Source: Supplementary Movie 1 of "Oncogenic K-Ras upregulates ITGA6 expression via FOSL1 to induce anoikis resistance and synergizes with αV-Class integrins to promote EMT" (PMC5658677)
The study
The authors grow MDCK canine kidney epithelial cells as polarized cysts in 3D Matrigel, switch on oncogenes in single cells of a cyst, and test how integrins contribute to the behaviour of transformed cells.

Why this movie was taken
It appears to be the control of the single-cell infection experiment. Formed cysts were exposed to highly diluted lentivirus expressing GFP alone, without an oncogene, so that only single cells were transduced. Green is GFP, marking the transduced cell and any progeny; red is H2B-mRFP, marking the nuclei of all cells. Single panel, live spinning disc confocal imaging, 40x air objective. Stacks of complete cysts were taken every 30 min for 48 h, which fits the 96 frames; no clock is printed. Filming began about 36 h (methods) or about 3 days (figure legend) after infection; the paper gives both. The scale bar is unlabelled in the frames; it is probably 50 µm, as in the matching figure.

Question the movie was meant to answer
What happens over time to the GFP-positive cell, its position and number, and to the surrounding cyst?

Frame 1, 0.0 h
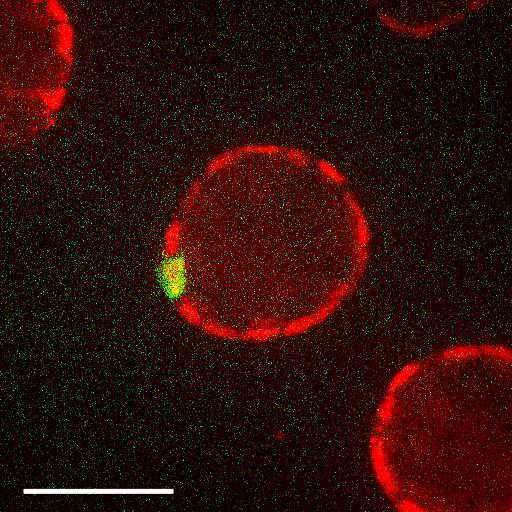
An MDCK cyst is a hollow ball of kidney epithelium one cell thick. In such cysts, each cell generally holds its basal side against the Matrigel through integrins, is sealed to its neighbours by tight and adherens junctions, and turns its apical side inward. Ions pumped across that apical face draw water into the lumen and keep it inflated. Here the H2B-mRFP nuclei form a single ring around a lumen with no distinct nuclei in it, so the central cyst is already mature. Its nuclei lie elongated along the wall, which suggests a thin epithelium, probably stretched by luminal fluid. The cyst is about 65 µm across if the bar is 50 µm.

One GFP-positive cell sits within this wall, between unlabelled neighbours. GFP overlaps its H2B signal and extends beyond it toward the matrix, as expected of a soluble protein filling nucleus and cytoplasm. The cell bulges slightly on its basal side but remains in line with the layer. Because lentivirus integrates into the genome, daughters should inherit the GFP.

With no oncogene aboard, this cell tests whether infection, GFP or imaging alone can make a cell divide, leave the layer or disturb the cyst. So far it appears normally integrated; one section cannot exclude labelled cells at other depths.

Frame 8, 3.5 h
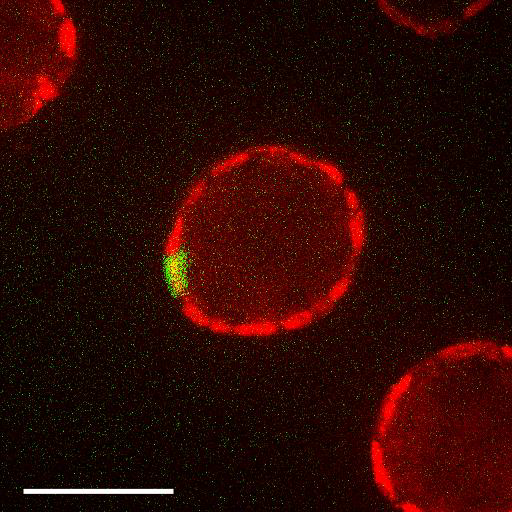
The GFP-positive cell stays an ordinary member of the epithelium: it is still single, between unlabelled neighbours, and shows no division or exit toward lumen or matrix. Over the first 2 h its basal bulge subsides and it lies flatter along the wall, as the nucleus of one adjacent neighbour also becomes more elongated. This is probably routine shape adjustment as junctional pull, matrix adhesion and luminal pressure rebalance, though a slightly different section through the cell could contribute.

The cell also keeps its place around the wall, so the cyst is not visibly rotating in this plane. Elsewhere, nuclei shift modestly but remain in one layer around an open lumen, with no clear mitotic figure. The cyst section is only a few per cent narrower, too little to separate fluid loss from a focus change.

GFP looks dimmer, but so does the background in the matrix, which suggests bleaching or display scaling rather than silenced expression.

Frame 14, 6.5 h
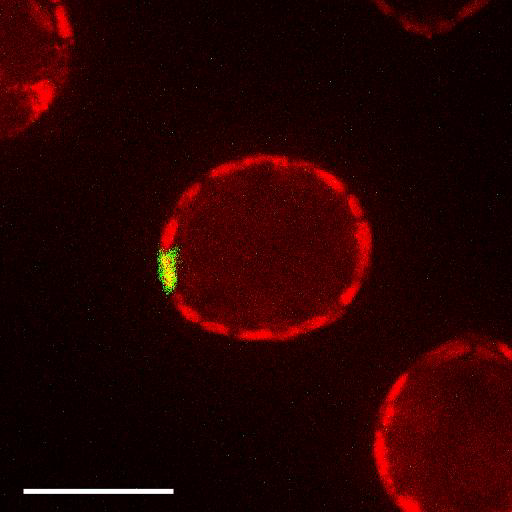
The GFP-positive cell is behaving like the unlabelled cells around it: it remains single, holds its position in the layer and follows the wall as the cyst slowly changes shape. Over these 3 h the cyst section widens by about 7% while its height hardly changes, and its slightly uneven outline becomes a smoother oval. As the wall beside the GFP-positive cell shifts outward, the cell stays in line with it and becomes a little thinner from apical to basal side.

Slow luminal fluid gain stretching the epithelium could explain this, but so could a tension-driven change of shape or a slightly different section; the roughly 5% larger area cannot separate them. The adjacent nucleus that had elongated is shorter again, which favours reversible shape adjustment. No mitotic figure or extruded nucleus is visible in this cyst.

Speckle outside the cells drops abruptly while the cell stays clearly GFP-positive, which favours an acquisition or display change over silenced expression.

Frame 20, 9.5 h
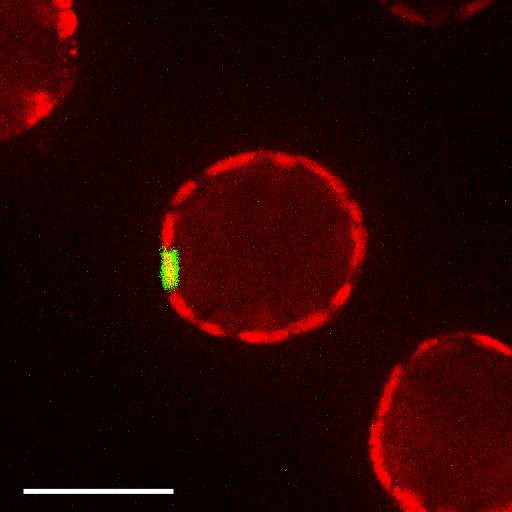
The cyst is rounding up while its epithelium stays intact: over these 3 h its section narrows by about 3% and gains about 4% in height, so its area hardly changes. This weakens steady luminal fluid gain as the reason for the earlier widening. More probably, cortical tension and luminal pressure are evening out the wall's curvature, though small focus shifts, suggested by nuclei blurring and then sharpening, could contribute.

The GFP-positive cell remains single, at the same place between the same apparent neighbours and flush with the layer. It becomes slightly shorter along the wall but shows neither mitotic rounding nor exit. So far, GFP expression has not visibly disturbed its adhesion or the epithelium.

In the cyst at the upper left, one nucleus becomes rounder and brighter, with small H2B-positive bodies nearby. These suggest nuclear fragmentation in a dying cell, but mitotic rounding beside older debris is also possible. The central cyst shows no such figure.

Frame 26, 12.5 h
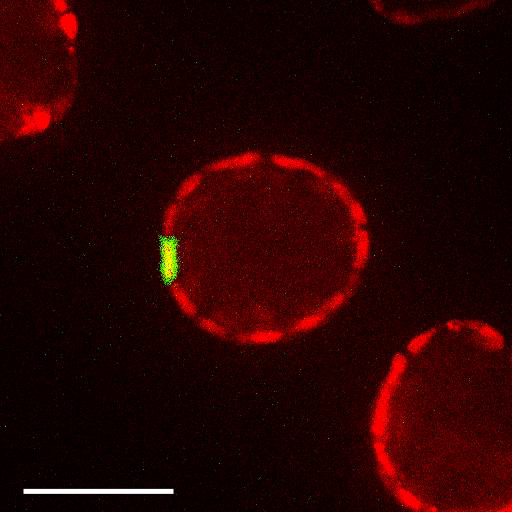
The GFP-positive cell slowly slides with its epithelium: it moves about 3 µm along the wall, roughly 5° around the cyst, while the outline hardly shifts, so stage drift is an unlikely cause. Both flanking nuclei and several on the opposite wall move in the same rotational direction, though by varying amounts. This suggests slight collective rotation with local rearrangement, perhaps driven by basal traction on the matrix, but a changed section could mimic part of it. It modifies the earlier reading of no visible rotation.

The cell remains single and in line with its neighbours, so movement along the layer has not become exit from it. Cyst width and height stay nearly constant, which indicates that the earlier rounding has paused.

In the upper-left cyst, the bright nucleus has not separated into daughters after 3 h, which weakens the mitosis reading. The small bodies beside it are fewer, consistent with debris dispersing or leaving the section.

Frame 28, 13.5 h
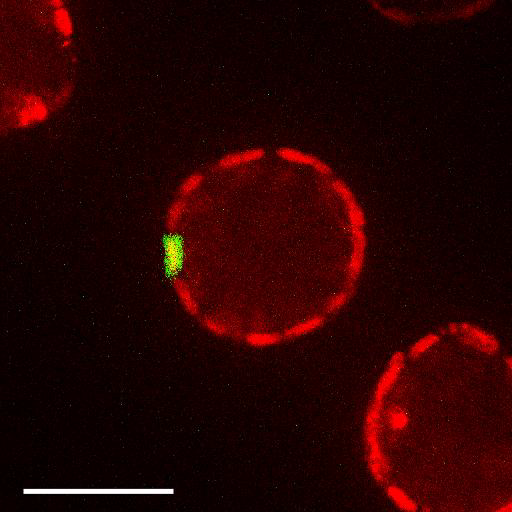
A cell in the cyst at the lower right is probably being extruded into its lumen: within 30 min a compact, round H2B-positive body, about 7 µm across, appears just inside the wall. Over the next 30 min it moves slightly farther inward, while the wall beside it still holds thin nuclei. In other epithelia, neighbours expel a dying or crowded cell by contracting around and beneath it, which keeps the barrier sealed. The compact chromatin suggests death, but mitotic rounding toward the lumen, or debris drifting into the section, is also possible. No GFP is visible there, so this looks like background turnover.

In the central cyst, nuclei on all sides shift roughly 1 to 3 µm around the wall in the same sense, which supports collective rotation. The GFP-positive cell moves along with them, becoming slightly shorter along the wall and thicker, as the cyst again becomes rounder. It remains single and in the layer.

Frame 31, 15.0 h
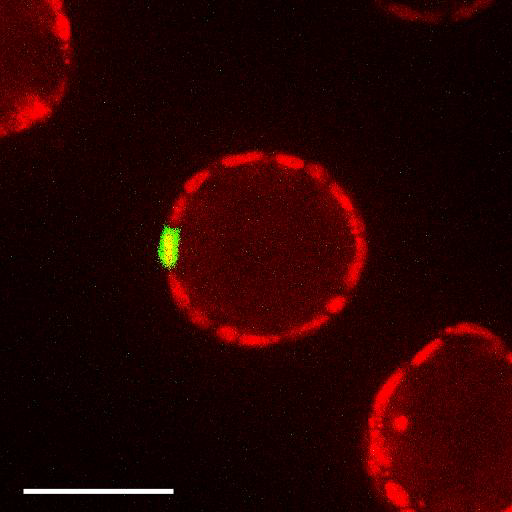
The central epithelium keeps creeping around its lumen as a sheet. The GFP-positive cell advances about 3 µm along the wall over 1.5 h, and its flanking nuclei and those on the opposite side move in the same rotational sense. Continued movement strengthens the collective-rotation reading, probably powered by basal traction on matrix while junctions hold the cells together. The labelled cell remains single and in the layer, with at most a slight outward bulge as the section widens by a few per cent.

Some long H2B profiles resolve into separate nuclei, and a compact nucleus appears beside a longer one near the bottom of the ring. With no chromosome plate visible, nuclei sliding into the section or coming into sharper focus is likelier than division, although a mitosis between stacks cannot be excluded.

In the lower-right cyst, the round body stays compact inside the lumen without forming daughters. Small H2B-positive bodies now dot the nearby wall, favouring cell death with fragmentation over mitosis.

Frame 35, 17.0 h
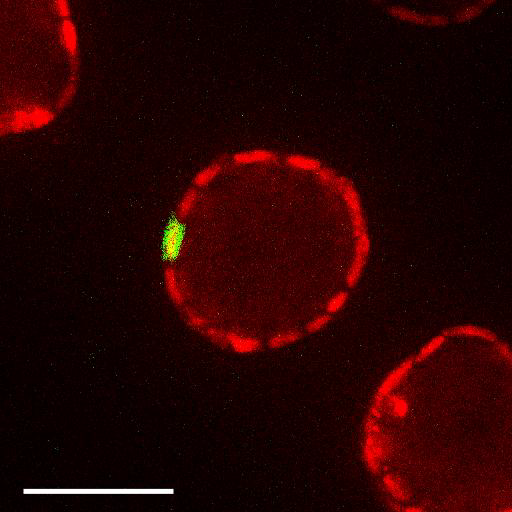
The labelled cell keeps travelling with its epithelium. It advances about 3 µm, roughly 5° around the cyst centre, much of it in the last 30 min, keeping the same apparent neighbours and turning to follow the wall's curve. Nuclei on the top and bottom walls move a similar or slightly greater distance in the same rotational sense, whereas one at the lower right hardly moves. The sheet is therefore not turning as a rigid ring. A tilted rotation axis alone would not explain this, because a rigid sphere cut near its equator slides at one speed all around the section; local rearrangement, with cells slipping past one another or through the section, is likelier. The GFP-positive cell keeps its length and is still single, with no sign of exit.

A long H2B profile on the lower wall has separated into two slender nuclei, while another nearby becomes thicker and brighter as the wall there bows outward. No chromosome plate appears, so focus change or overlapping nuclei remain likelier than mitosis.

In the lower-right cyst, the luminal body shifts about 5 µm, mostly in the last 30 min, beside a fainter H2B-positive mass. It remains compact, consistent with a dead cell and debris loose in the lumen.

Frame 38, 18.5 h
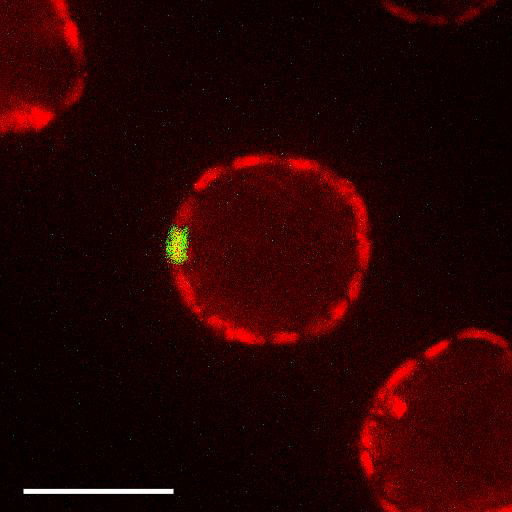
The rotation briefly reverses around the GFP-positive cell. Between 17.0 and 18.0 h the cell slips back about 3 to 4 µm, roughly 7°, and nuclei on the left and top walls slip back with it; in the last 30 min it starts forward again by about 3°. The bottom nuclei do not join this retreat and even move a little forward, so cells converge behind the labelled one.

The GFP-positive cell becomes about 10% shorter along the wall and somewhat thicker, as expected if neighbours crowd it or the stretched sheet relaxes at constant cell volume. It remains single, at most bulging slightly outward, with both neighbours still flanking it. The lower wall moves inward, and the cyst section loses about 5% of its height and 1 to 2% of its width, so its area falls by roughly 4%. Luminal fluid loss, cortical tension outweighing luminal pressure, or a section slightly farther from the equator could explain so small a change. Collective creep is thus intermittent and locally reversible, and moving back along the layer has not become exit from it.

In the lower-right cyst, the compact luminal body stays put beside the wall with fainter H2B-positive material, so it is probably lodged there, not freely loose as I suggested.

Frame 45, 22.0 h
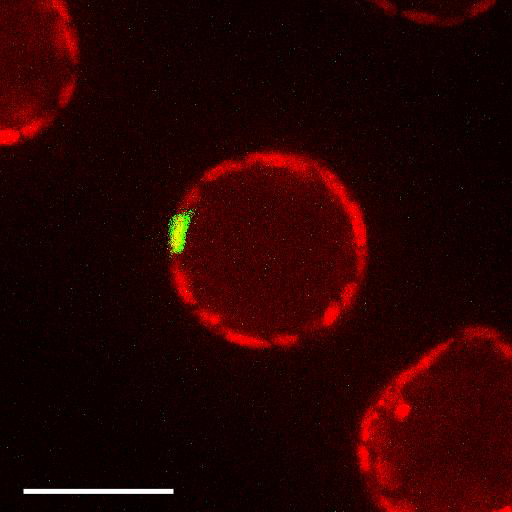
The central epithelium resumes its creep and becomes rounder without regaining area. The GFP-positive cell advances about 4 to 5 µm, roughly 9° around the cyst, with more than half of that in the first hour. Nuclei on the top, lower-left and lower-right walls move in the same sense, while those at the bottom barely move, so the sheet still does not turn as a rigid ring.

The cyst section regains about 3% in height, mainly by 20 h, but narrows by a similar fraction, so its area stays within about 1%. This favours a change of shape, as tension and luminal pressure even out the wall's curvature, over refilling of the lumen. The labelled cell becomes longer along the wall, most clearly by 20 h, and then thinner, as expected of a cell keeping its volume as it is restretched along the layer, perhaps by neighbours creeping at different speeds. The cell remains single and flush with its neighbours.

In the lower-right cyst, the compact body stays almost in place as the wall above it straightens and nuclei there look longer. It still forms no daughters, which fits a dead cell retained in the lumen.

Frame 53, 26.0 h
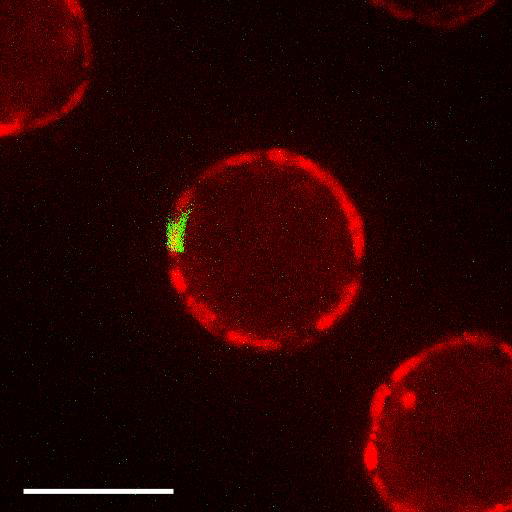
The central epithelium pauses beside the GFP-positive cell. The cell makes no net progress in 4 h and stays single between its flanking nuclei, while lower-left nuclei creep a few µm closer behind it in the usual sense. The cyst section changes by only about 2%. Local crowding behind a stationary cell would fit a sheet whose members slip and rearrange rather than rotate rigidly.

The cell's H2B signal weakens by about 10%, mostly in the first 1.5 h, and its GFP narrows at the leading end and then becomes fainter in the last hour. Because neighbouring nuclei remain as bright, the section now probably passes through more of its cytoplasm and less of its nucleus. Silencing or bleaching of GFP alone would not weaken H2B. One nucleus at the bottom of the ring also fades out over these 4 h, as expected if some cells move through the imaged plane, although focus drift could contribute. I see no extrusion or division.

In the lower-right cyst, the angular wall rounds outward while its nuclei separate more clearly. The fainter luminal mass disappears from the section, but the compact body persists without daughters, still consistent with a retained dead cell.

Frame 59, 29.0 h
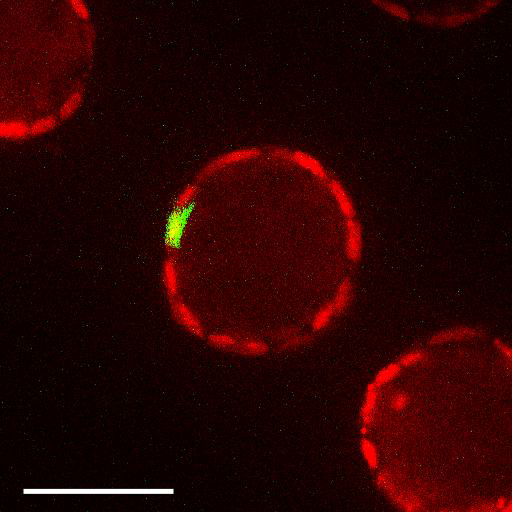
The central epithelium resumes a slow creep while staying sealed as one layer. The GFP-positive cell advances about 3 µm along the wall, bottom nuclei move about 2 µm in the same rotational sense, and those on the right barely progress. It remains single, flush and between the same flanking nuclei, and it lengthens slightly as its leading end advances more than its trailing end.

Its GFP dips by about a quarter at 27.5 h and is restored by 28.0 h, while H2B in this cell and around the ring hardly changes. So brief a dip cannot be loss and renewed expression of the protein; a momentary acquisition change or small focus slip is likelier. The recovery also argues against GFP silencing.

The long H2B profile on the right wall resolves into several nuclei without visible chromosome plates, so better-resolved neighbours are likelier than division. The roughly 3 to 4% taller cyst section may reflect focus rather than fluid gain. In the lower-right cyst, the luminal body looks a little smaller and dimmer from 28.5 h, as wall nuclei there separate, and still forms no daughters; focus or slow decay could explain this.

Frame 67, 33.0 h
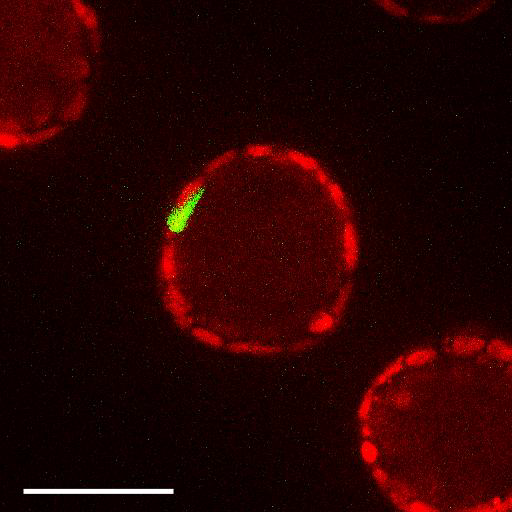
The central epithelium creeps further around its lumen without changing size. The GFP-positive cell advances about 5 µm, roughly 10° around the cyst, fairly steadily from 30 h: its trailing end moves first, until 31 h, and its leading end then stretches ahead. Left and bottom nuclei move most in the first part of this run and upper ones later, while those on the right move least, so much of the ring takes part, unevenly.

The labelled cell gains on the neighbour ahead and becomes a sharper wedge, its narrow end overlapping the luminal side of that neighbour's nucleus. Local crowding or an oblique cell contact could cause this. Its broad end stays at the basal surface, so this is not exit, and it remains single.

At the lower right of the ring, one unlabelled nucleus shortens, rounds and bulges toward the lumen, mainly after 31.5 h. Early mitotic rounding, incipient extrusion or simple relaxation could explain it; no chromosome plate or fragmentation is visible yet.

In the lower-right cyst, the luminal body stays bright and compact until 31.0 h, then dims abruptly at 31.5 h as new nuclei blur into view along the top wall. A depth change there explains this better than decay of the dead cell.

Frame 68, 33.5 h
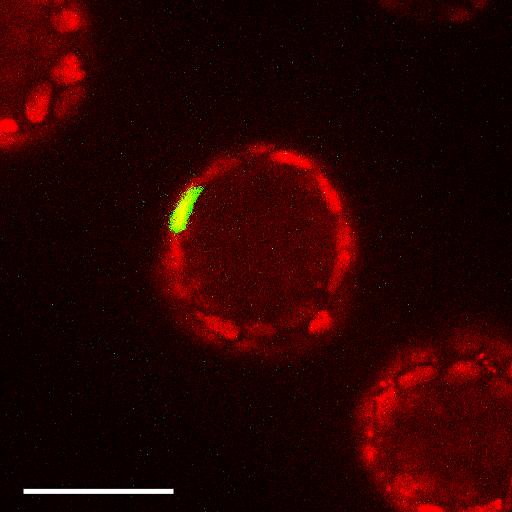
The cysts probably have not remodelled in these 30 min; the imaged plane has moved to another depth. All the cysts change together: in the upper-left one, slender wall nuclei give way to broad oval ones, and the central ring narrows inside a haze of H2B signal. This fits a section farther from the equator, cutting sloping walls obliquely. The apparent second row of nuclei at the bottom of the central cyst is therefore no evidence of multilayering, nor its narrower lumen of fluid loss.

The GFP-positive cell stays single and in the layer. At this depth its GFP overlaps H2B along much of its length, and the neighbour's nucleus no longer lies beside its narrow end, which favours an oblique cell contact over crowding for the earlier wedge.

The compact lower-right nucleus persists, somewhat angular, without a clear chromosome plate or daughters, so its fate stays open. In the lower-right cyst, the luminal body leaves the section while small H2B-positive fragments appear along the wall, consistent with older cell debris at this depth.

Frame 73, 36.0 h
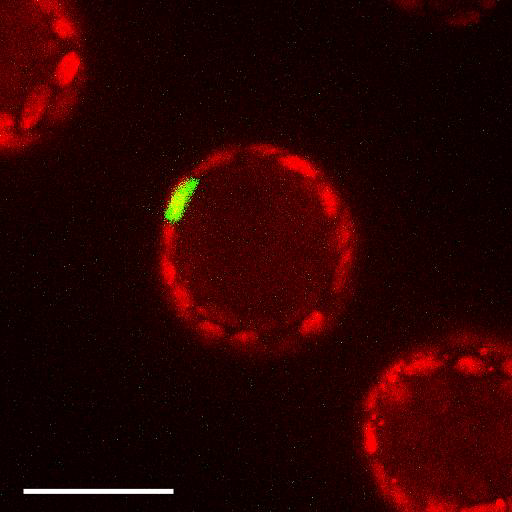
The central epithelium keeps creeping in the same rotational sense and remains a single layer. The GFP-positive cell advances about 3 µm along the wall, while a nucleus on the top wall and the compact one at the lower right slide 2 to 3 µm the same way. The labelled cell is still single and anchored in the layer; H2B now lies mainly at its centre with GFP-filled cytoplasm at both ends, as expected of an interphase cell.

The blurred double row at the bottom gradually resolves, as inner nuclei fade and the outer ones line up with sharper nuclei on the lower-left wall. Wall nuclei in the lower-right cyst also become sharper and thinner, so the section has probably drifted back toward the equators. This supports the oblique-cut explanation over multilayering.

The compact lower-right nucleus becomes a smoother oval along the wall, without daughters, fragmentation or exit. Mitosis and extrusion therefore now look unlikely; transient rounding within the moving sheet fits better.

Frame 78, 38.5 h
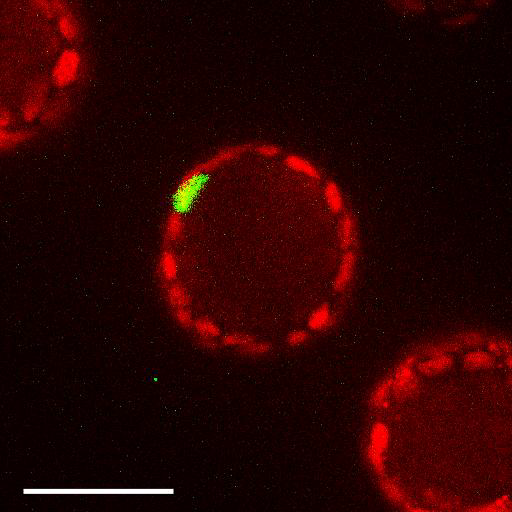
The central epithelium now rearranges locally rather than turning as a ring. The GFP-positive cell advances about 3 to 4 µm, roughly 7°, and a left-wall nucleus follows it. The compact lower-right nucleus instead slides about 3 µm backward along the wall, mostly by 37.5 h, and right-wall nuclei make no forward progress. A small drift of the field accounts for only part of this difference. Nuclei gradually emerge from the haze in the gap at the bottom of the ring; with neither a chromosome plate nor a splitting nucleus visible, arrival from another depth or refocusing is likelier than division.

The GFP-positive cell becomes slightly shorter and thicker, and its narrow end again overlaps the luminal side of the next nucleus. This wedge returns as the section nears the equator, which supports an oblique cell contact. The cell remains single and basally anchored.

In the lower-right cyst, fewer H2B-positive fragments remain beside the bright wall nucleus, consistent with debris dispersing or leaving the section.

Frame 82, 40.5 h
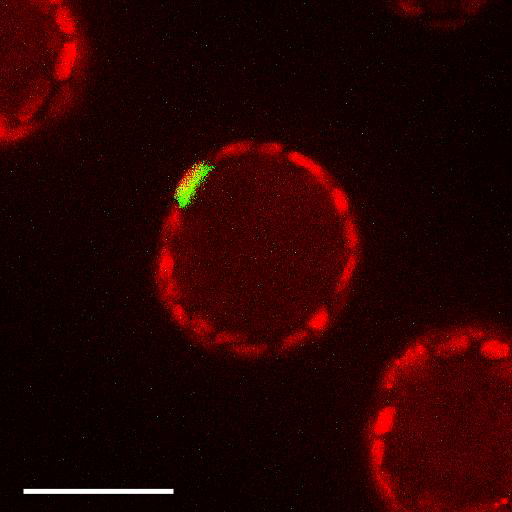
The central epithelium returns to slow collective creep, and the lower-right cyst now also appears to rotate. The GFP-positive cell advances about 2 to 3 µm along the wall, mostly in the first hour, while bottom and upper-right nuclei move about 2 µm in the same sense. The compact lower-right nucleus stays put, so its earlier backward slide has stopped without the sheet turning rigidly.

The GFP-positive cell becomes slightly longer, thinner and more even, and the next nucleus separates from its narrow end, so the wedge is again transient. H2B lies along its basal side, either its own nucleus or a neighbour's overlapping it obliquely. It remains single and in the layer. The cyst section is about 5% larger, which could reflect stretch, but sharper nuclei point to a more equatorial section.

In the lower-right cyst, nuclei steadily travel about 5 µm around the wall; the bright one pulls clear of the nucleus behind it, without visible division. Rotation in this GFP-negative section suggests normal epithelial behaviour rather than a GFP effect.

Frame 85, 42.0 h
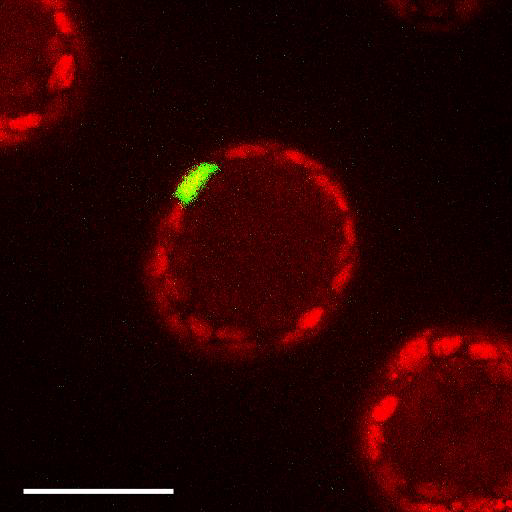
An unlabelled cell in the upper-left cyst may be entering mitosis. Its broad, faint nucleus gives way by 41.5 h to bright, ragged, clumped H2B on the luminal side of the wall, resembling prometaphase chromatin. By 42 h a compact bar, about 10 µm long, lies some 8 µm nearer the basal side. It could be a metaphase plate, but without separating chromatids, a different nucleus entering focus remains possible.

The GFP-positive cell remains single and flush with the layer, advancing about 1 to 2 µm. It looks thicker, with GFP and H2B overlapping through most of its body rather than H2B only along its basal side; a section passing more centrally through its own nucleus could explain both. Lower-left nuclei blur into a double row as H2B-positive fragments reappear in the lower-right cyst, favouring another depth change over multilayering.

In that lower-right cyst, the left-wall nucleus climbs while top nuclei shift oppositely, which weakens my earlier reading of coherent rotation.

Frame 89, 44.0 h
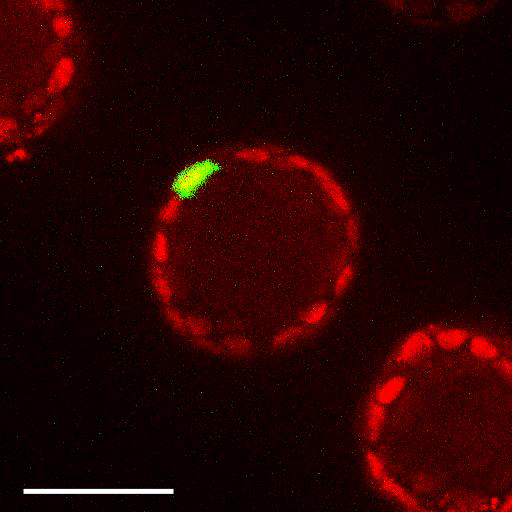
The epithelium behind the GFP-positive cell catches up with it: left-wall nuclei advance about 3 to 5 µm, whereas the labelled cell moves only 1 to 2 µm and right-wall nuclei make no forward progress. This unequal creep could compress the cell along the wall, perhaps explaining its blunter, thicker trailing end and slight basal bulge. It remains single and between neighbours, with no exit. The lower-left double row resolves into mostly one layer as nuclei sharpen, again supporting a depth change over multilayering.

In the upper-left cyst, the single bar does not persist: from 42.5 h a second, equally bright H2B body meets its far end, and by 43.5 h the two form a V at least 15 µm across, cut off by the edge of the field. These could be new daughters side by side or a neighbour entering the section, so division is neither shown nor excluded. At 44.0 h the nearer arm is gone and H2B-positive fragments lie along and just outside the wall. Death with basal loss is possible, but the depth change seen in the central cyst could equally swap nuclei for older debris.

In the lower-right cyst, left-wall nuclei climb about 6 to 7 µm and top nuclei now shift slightly in the same sense, so uneven rotation is plausible again. A ragged luminal H2B body seen only at 42.5 h is probably drifting debris.

